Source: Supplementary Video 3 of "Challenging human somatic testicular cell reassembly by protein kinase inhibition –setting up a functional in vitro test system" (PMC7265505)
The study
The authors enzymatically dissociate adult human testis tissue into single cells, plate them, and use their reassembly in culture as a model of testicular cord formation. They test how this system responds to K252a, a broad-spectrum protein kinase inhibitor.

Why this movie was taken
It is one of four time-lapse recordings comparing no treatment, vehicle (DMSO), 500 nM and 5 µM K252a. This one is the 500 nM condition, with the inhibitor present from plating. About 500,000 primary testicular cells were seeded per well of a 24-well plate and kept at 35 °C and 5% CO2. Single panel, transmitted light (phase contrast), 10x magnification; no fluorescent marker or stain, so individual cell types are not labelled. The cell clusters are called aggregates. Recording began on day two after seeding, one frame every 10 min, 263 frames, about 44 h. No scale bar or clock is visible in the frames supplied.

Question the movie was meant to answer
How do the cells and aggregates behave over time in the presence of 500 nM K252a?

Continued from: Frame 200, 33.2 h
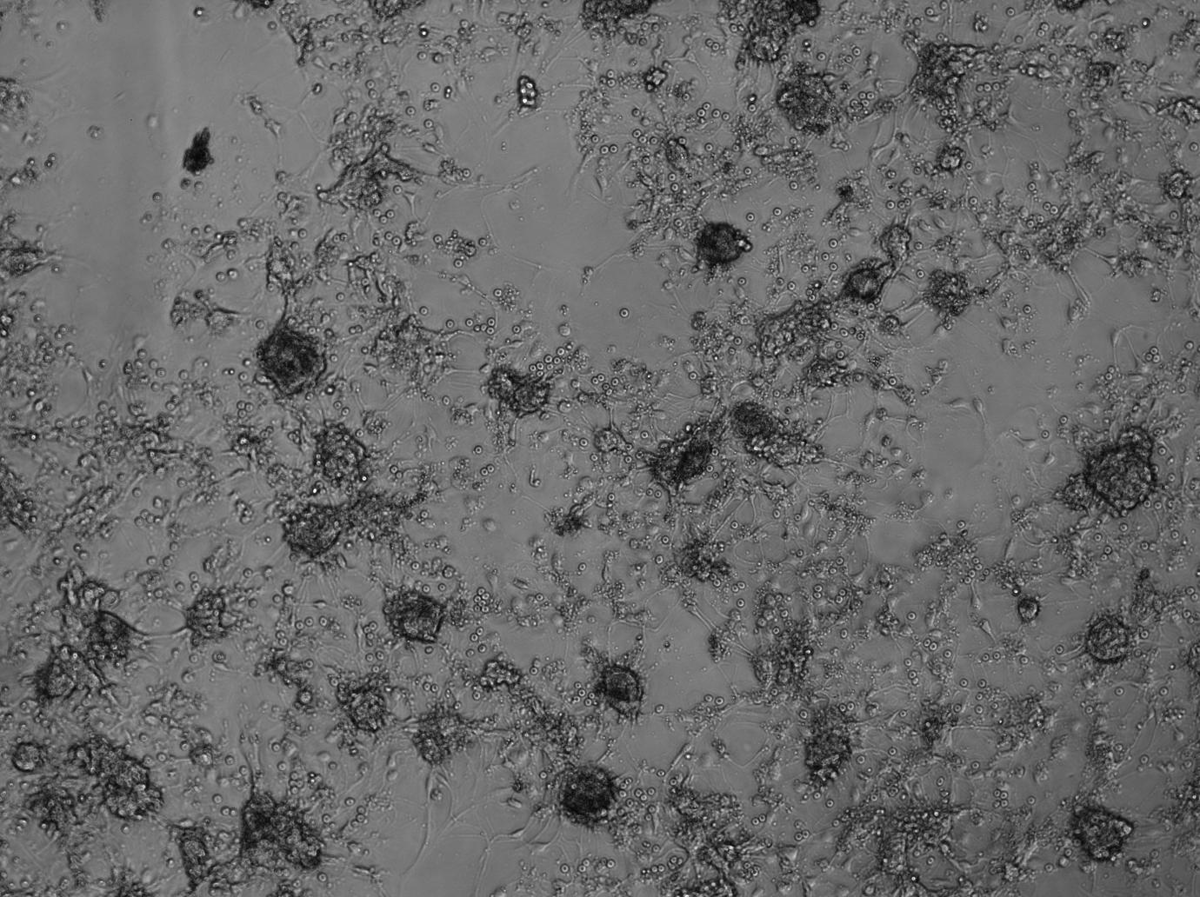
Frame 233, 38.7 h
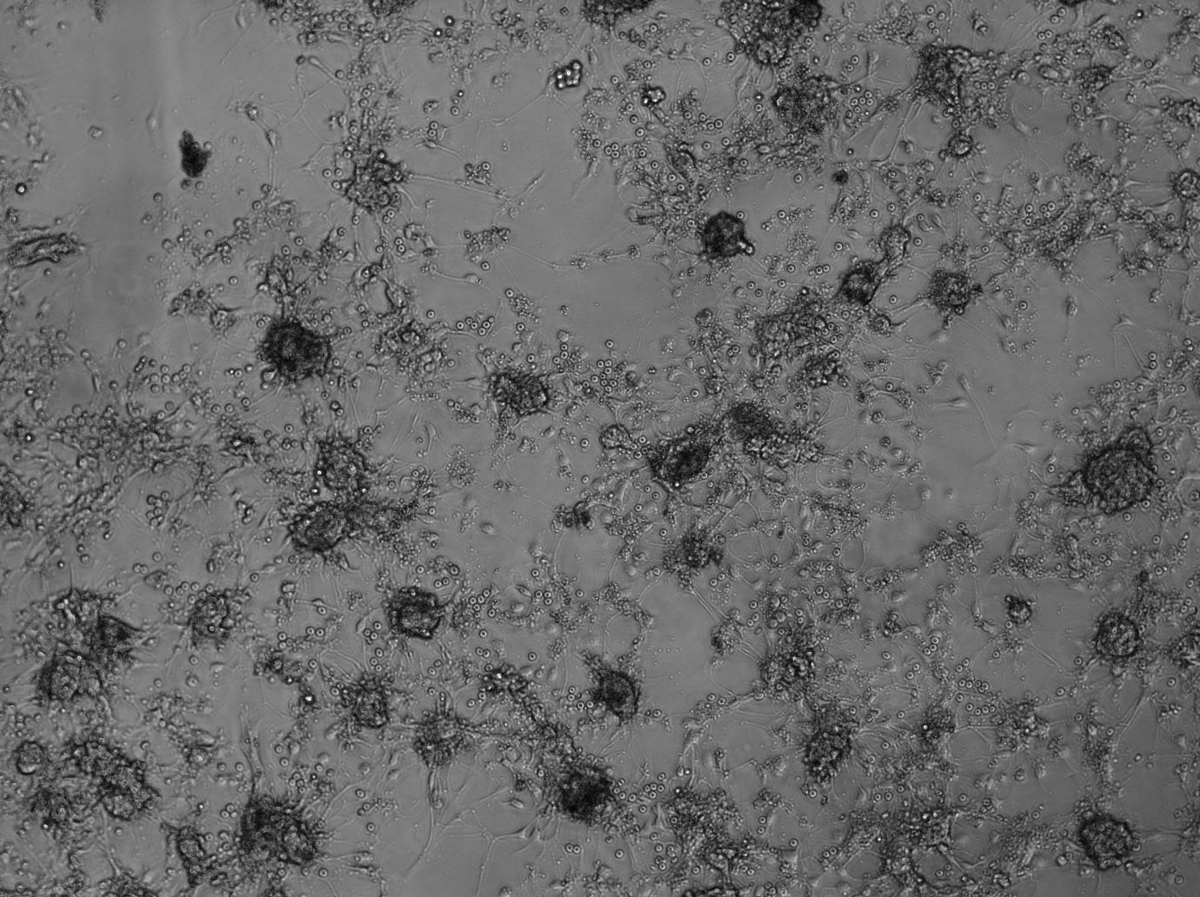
Contractile cells are now shortening some of the links they built, so tension in 500 nM K252a can move clusters as well as strain the bridges. The large left aggregate and the small cluster above it close their spacing by about a fifth, mostly by 37 h; their strand shortens and the pointed apex blunts. Both bodies move by similar amounts, as expected if shared actomyosin pull acts on two partners that can each slip. The upper left-centre aggregate keeps descending onto the joined pair below and makes contact around 37 h, though a waist still separates them. In rat testis cultures, contractions of peritubular cells draw Sertoli-cell clusters together in this way (PMC3610873), but the cells here are unlabelled.

Other links fail: the curved process in the lower-left group thins and is lost by about 37 h, leaving a pointed stub, so it probably detached or retracted.

The upper-left strands condense into a compact star with long processes. An elongated group of cells at the left edge advances onto bare substrate behind thin leading processes. Loose cells beside the lower-centre aggregate gather into a denser chain reaching its edge, perhaps a short cord precursor. Most large aggregates, including the central pair, remain distinct.

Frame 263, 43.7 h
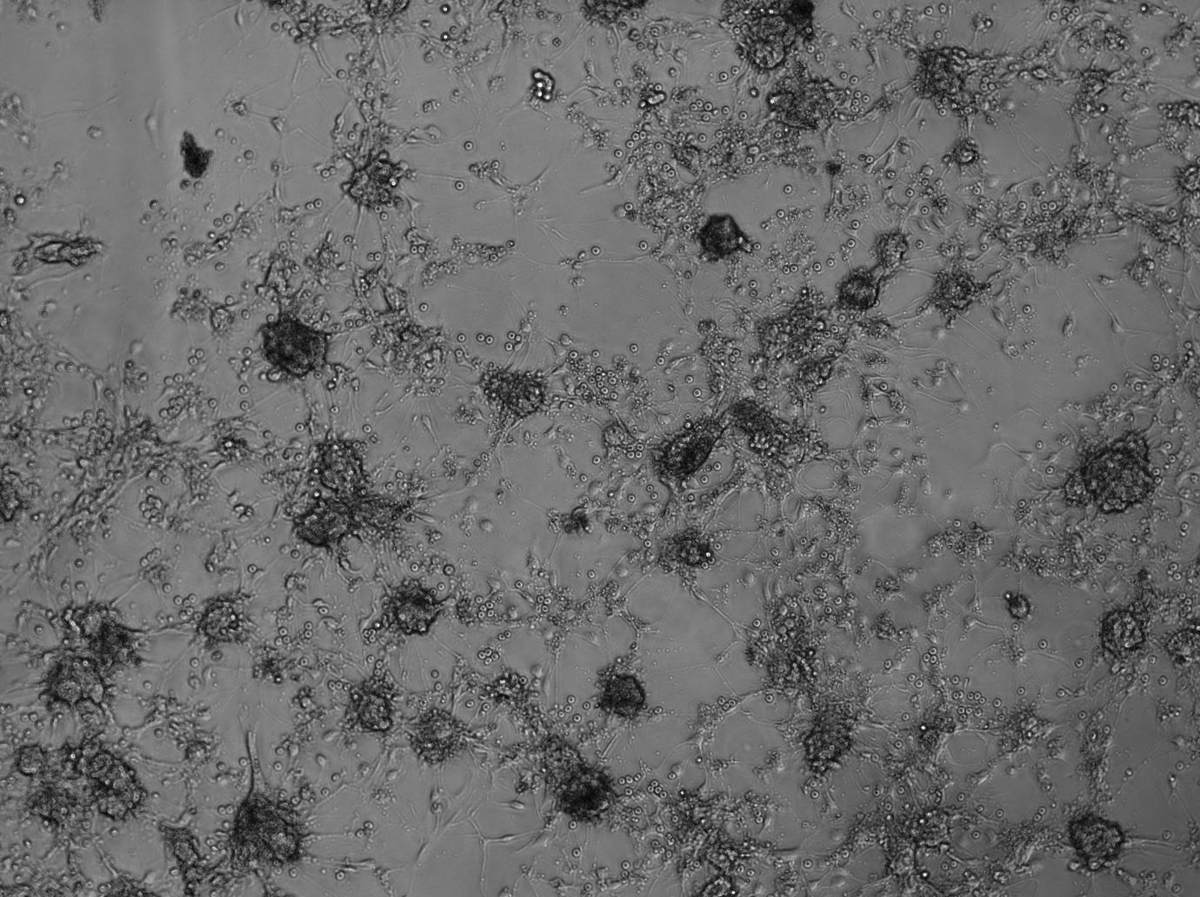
Cohesion and contraction are turning some loose links into compact joined bodies. In the left-centre group, the upper aggregate closes most of the remaining waist, chiefly after about 40 h, so that it, the lower aggregate and the loose neighbour form a three-lobed mass, suggesting that adhesion is progressing toward merging. At lower left, the triangular aggregate and the granular lobe beside it round into one compact body, while its long process thickens and straightens. Beside the lower-centre aggregate, the loose chain shortens and its near end condenses against the core, leaving a small cluster behind. I had suggested it was a cord precursor, but recruitment into the aggregate now looks likelier.

In the central pair, the left aggregate draws out a tip that narrows the gap to its neighbour, though fusion isn't evident. A fine strand again links the lower-left pointed stub to the cluster on its right by about 42 h, so links can form repeatedly. Spindle-like cells in the left cell-rich region tighten into diagonal streams, probably through shared tension and contact guidance, and the elongated left-edge group moves fully onto bare substrate.

After about 44 h in 500 nM K252a, local assembly continues without long cords; whether the inhibitor causes that limit requires the controls.

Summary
Dissociated human testis cells rebuild clusters by balancing cell–cell cohesion and contraction against substrate adhesion and protrusion. Actomyosin, cadherins and peritubular cells probably contribute, but none is labelled. By day two (0 h), compact and loose aggregates coexist among spindle-shaped and round single cells. Through 11 h, aggregates mainly reshape locally: the elongated one thickens its arm by 5.7 h, and others round up. Around 13–17 h, spindle-like processes fringe some margins, with little gain in footprint, and one fringe is partly drawn back by 22 h. Short-range joining begins at about the same time. The small dense lower-left aggregate settles against a looser neighbour, and the three left-centre aggregates, stably spaced until 22 h, draw together: the upper one closes about 40% of its centre spacing by 43.7 h and they form a three-lobed mass. The large left aggregate sends a strand to a small cluster from about 25 h, and both move together by 39 h. Another link fails by about 37 h and re-forms by 42 h. Slender cells extend across formerly bare substrate, and a loose chain condenses against the lower-centre aggregate. Most large aggregates still stand apart at 43.7 h, without long cords.

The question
The movie largely answers the question for this one field. In 500 nM K252a, cells continue to move, spread, retract and link, while aggregates compact and sometimes join near neighbours. The 5.7 h frame shows reshaping, 16.7 h protrusion, 33.2 h strands under apparent tension, and 43.7 h local consolidation. The authors' legend says elongated cells protrude radially but no aggregates coalesce; the radial cells are clear and most aggregates stay apart, but the left-centre group does become nearly continuous. The companion recordings give context. Without treatment, two large aggregates close their gap and join within about 12 h. With vehicle, three already close aggregates become a continuous band by about 28 h. In 5 µM, the field hardly changes. So 500 nM leaves motility largely intact, unlike 5 µM, and joining looks less extensive than in the controls. Aggregate size and starting spacing differ between these single fields, so the comparison cannot prove that 500 nM limits assembly. The movie also lacks the first two days and reports neither cell identity, viability nor kinase activity.

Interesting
1. Some elongated assemblies round up: the central elongated aggregate shortens by 22.2 h, and the loose lower-left band sheds its lower end and becomes an oval cluster by 43.7 h. Near-isotropic tension may oppose cord elongation. I am confident of the shape changes, not the cause. Tracking aspect ratio across all conditions, with graded myosin inhibition, would test this.

2. Contact does not guarantee merging: the upper-right pair keeps a neck from 33.2 to 43.7 h, while the left-centre bodies consolidate. Differences in cell composition, matrix coats or cortical tension could explain this. The contrast is fairly clear, the explanation speculative. In rat cultures, peritubular contractions combine clusters into cord-like structures (PMC3610873). Staining for SOX9, smooth-muscle actin, cadherins and laminin, plus laser-cutting the necks, would help.

3. Slender, branched cells cross the upper and lower clearings by 43.7 h, while many round cells stay unincorporated. A migratory, possibly peritubular or fibroblast-like population may lay routes for later links, while round cells may be germ cells or dying cells. I am confident of the extension and moderately unsure of the identities. Lineage markers, a viability dye and tracking whether links follow these routes would test it.

